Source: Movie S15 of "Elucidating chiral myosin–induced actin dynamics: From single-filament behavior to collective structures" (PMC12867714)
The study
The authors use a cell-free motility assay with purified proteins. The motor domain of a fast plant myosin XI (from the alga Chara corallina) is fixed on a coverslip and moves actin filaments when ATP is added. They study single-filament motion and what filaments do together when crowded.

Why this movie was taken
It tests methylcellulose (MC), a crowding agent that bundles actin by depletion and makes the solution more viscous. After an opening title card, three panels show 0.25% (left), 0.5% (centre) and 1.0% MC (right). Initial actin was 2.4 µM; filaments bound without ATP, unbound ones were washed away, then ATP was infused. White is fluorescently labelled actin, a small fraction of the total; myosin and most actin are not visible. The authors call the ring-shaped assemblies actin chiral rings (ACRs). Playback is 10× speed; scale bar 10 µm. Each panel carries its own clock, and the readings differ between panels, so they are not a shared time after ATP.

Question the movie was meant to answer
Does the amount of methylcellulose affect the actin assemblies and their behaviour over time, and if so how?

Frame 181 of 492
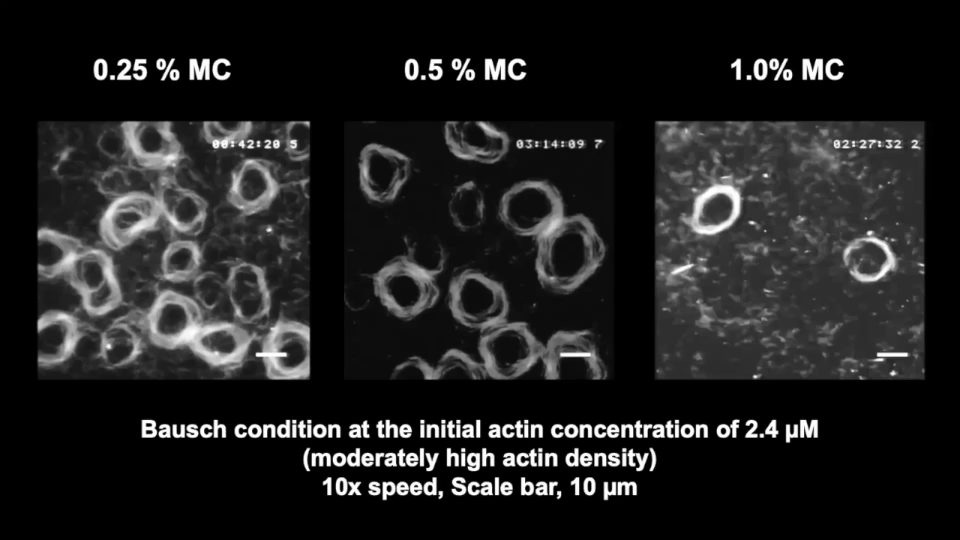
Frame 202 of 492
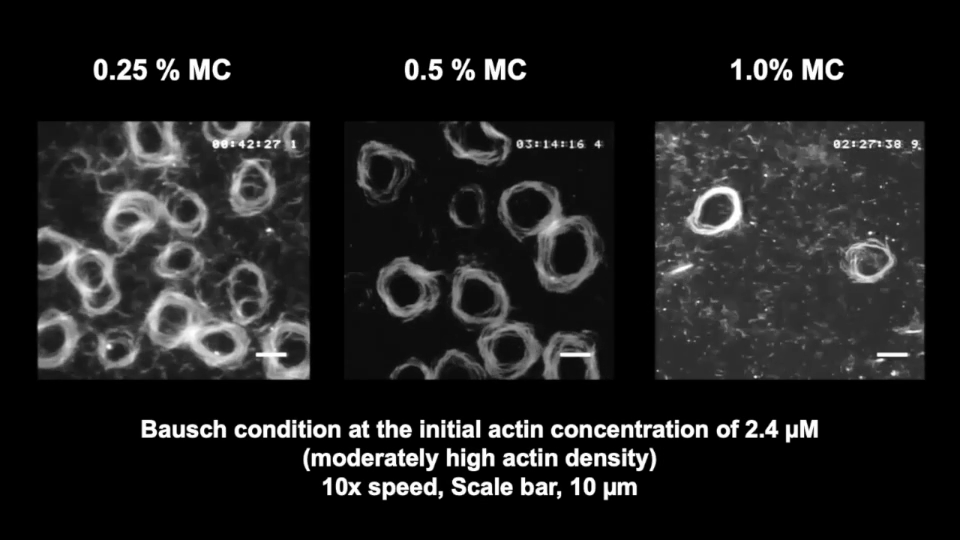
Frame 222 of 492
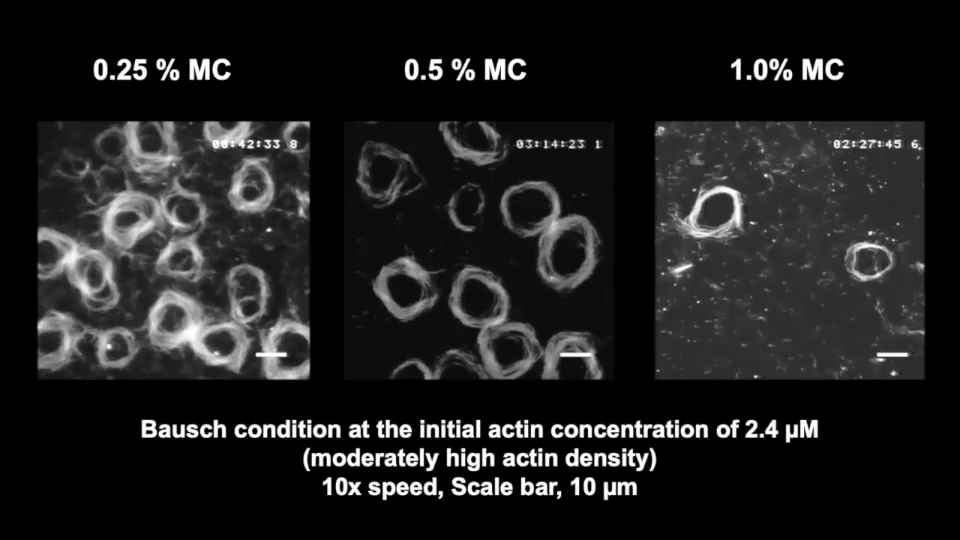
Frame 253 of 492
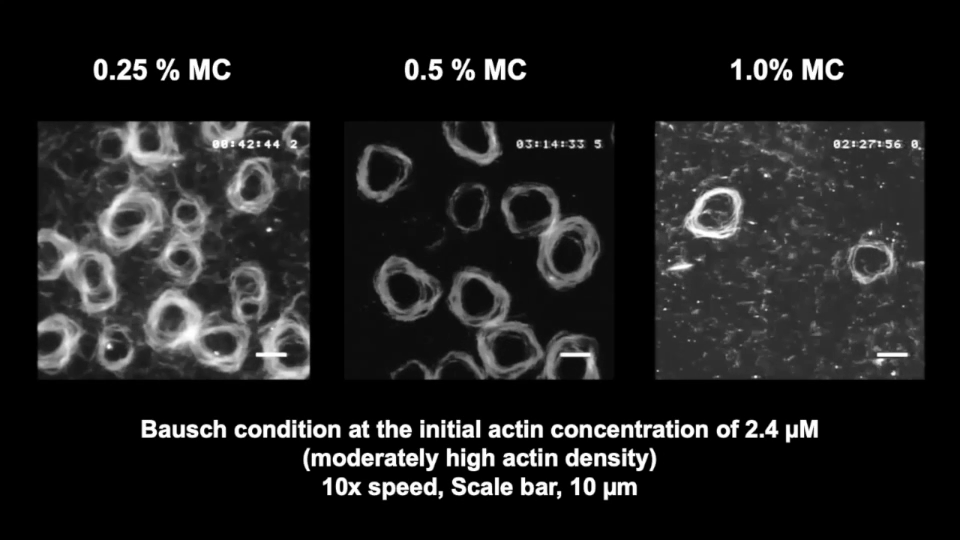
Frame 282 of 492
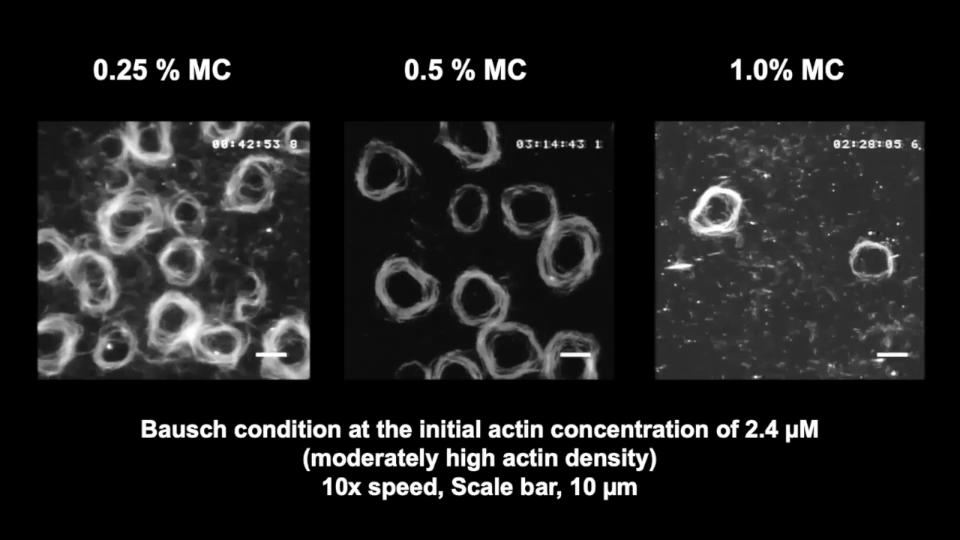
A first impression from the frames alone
Ring shapes and positions stay fixed while actin circulates through them, like tank-treading. Seen: wall patterns circulate clockwise, yet from about frame 326 the upper-right oval keeps roughly the same tilt, the left ring keeps its long axis, and the late 0.5% oval keeps its axis. Ring centres barely move over about 100 s. A rigidly rotating ellipse would turn its long axis. Inference: shape is not carried with the filaments. Either following filaments retrace the track of those ahead, neighbours confine the ring, or the myosin surface has lasting local differences that template the path. The oval in the open part of the 0.25% field makes neighbour confinement less likely for that ring.

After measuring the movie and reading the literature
Actin ring shapes turn slowly as filaments circulate
In two recordings with methylcellulose, actin patterns lapped 11 rings about every 12-18 seconds, while the ring outlines stayed nearly in place and tended to turn the same way by only about 5 degrees per lap.

Three things are missing, so they come first. The slow drift described here was not shown in any of five other movies; its cause was not tested; and it rests on 11 rings in two fields.

The first reader proposed that ring shapes stay fixed while actin circulates through them. The central half holds: shape is not carried with the filaments. The other half does not: shapes are not fixed.

I followed the walls of 11 rings in the 0.25% and 0.5% methylcellulose panels for 104 s. Bright patches run clockwise in all 11, at 20-29 degrees per second, one lap every 12-18 s. Rigid rings would turn their long axes six to eight times. Instead the axes move at 0.07-0.60 degrees per second, about 1% of that. Centres end within about 2 um of where they began.

The slow axis motion seems to have a direction. Over 20 s steps it is clockwise, with the flow, in 11 of 11 rings; over 60 s steps in 10 of 11. Only five are significant singly. The upper-right 0.25% oval, named as fixed, goes from 79 to 39 degrees; the small 0.5% oval from 83 to 44.

Could bright patches deceive the tracker? Synthetic fixed ovals gave zero and injected drifts of either sign were recovered. Running the movie backwards reversed the drift in every ring. The field did not rotate clockwise. Other results go against a clean drift: five rings turn back for some 20 s windows, the central hole gives the opposite sign in one ring and different sizes in others, and higher shape modes do not share the direction.

Without methylcellulose, rings are rounder and directions mixed: 4 of 9 clockwise in S2, 11 of 16 in S3, pooled rates including zero. That neither shows nor excludes the drift there.

The best reading, inferred only, is trail following with small errors: filaments take their neighbours' lanes, so an oval survives, but each lap is laid slightly downstream. A fixed myosin pattern alone fits poorly, since axes turn while sites stay. Neighbour contact cannot explain the upper-right oval, which lies in open space.

The source paper reports fixed positions and fixed lanes, and Fig. 3E pictures 17 s of circulation in a non-circular ring. Outline turning is not measured in the parts I read. I did not open the Fig. S9 image, taken from this same movie. I opened no other paper; the search covered openly licensed abstracts.

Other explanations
1. Rigid rotation: rejected, 0/11 rings. It predicts about 24 deg/s axis turning; at most 0.6 seen.
2. Lasting myosin surface template: about 0.1 as main cause of shape. For: stable sites. Against: axes turn some 20-55 deg in most clearly oval rings while centres stay. It may still hold position; the restart test was not done.
3. Neighbour contact: about 0.15. For: many rings touch. Against: the upper-right 0.25% oval lies in open space, and the 0.5% small oval is free of contact until about frame 422 yet drifts throughout (14/14 block steps CW).
4. Wander, or field-wide common cause, that happens to look CW: about 0.2. For: two fields only, 6/11 rings not significant singly, no common direction in S2/S3. Against: 11/11 sign at 20 s lag.
5. Tracker bias from moving bright patches: rejected.
6. Stage or camera rotation: rejected.
7. Filaments joining or leaving, or rings merging: likely reshapes the two-lobed left 0.25% ring.

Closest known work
Nearest paper opened: PMC12867714 (the source). Same: rings stay in place, filaments keep lanes, and a non-circular ring is circulated for 17 s (Fig. 3E). Left as new: measurement over 6-8 laps that outline and flow are separated, and the slow turning of the outline with the flow.
Seen as search abstracts only, not opened: PMC10709145 (curved active FtsZ filaments forming chiral assemblies), PMC5979038 (FtsZ dynamic rings by treadmilling), PMC4557359 (colloidal roller vortices). Their opening lines mention no slow precession of outline, but their full texts were not checked. Classic actin-ring and microtubule-vortex papers did not surface in the open-licence search. Tank-treading of vesicles and red cells is established knowledge, so separating shape from material motion is not new in itself.

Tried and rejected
Rigid rotation, field rotation and tracker bias rejected. One-frame-lag axis rates are biased by passing bumps in synthetics and were not used. Harmonics 3 and 4: mixed signs. S17 large and small rings: failed fits, discarded. S7 extra late rings: displaced seeds, discarded. The 1.0% panel was not analysed: two rings, one of which falls apart.

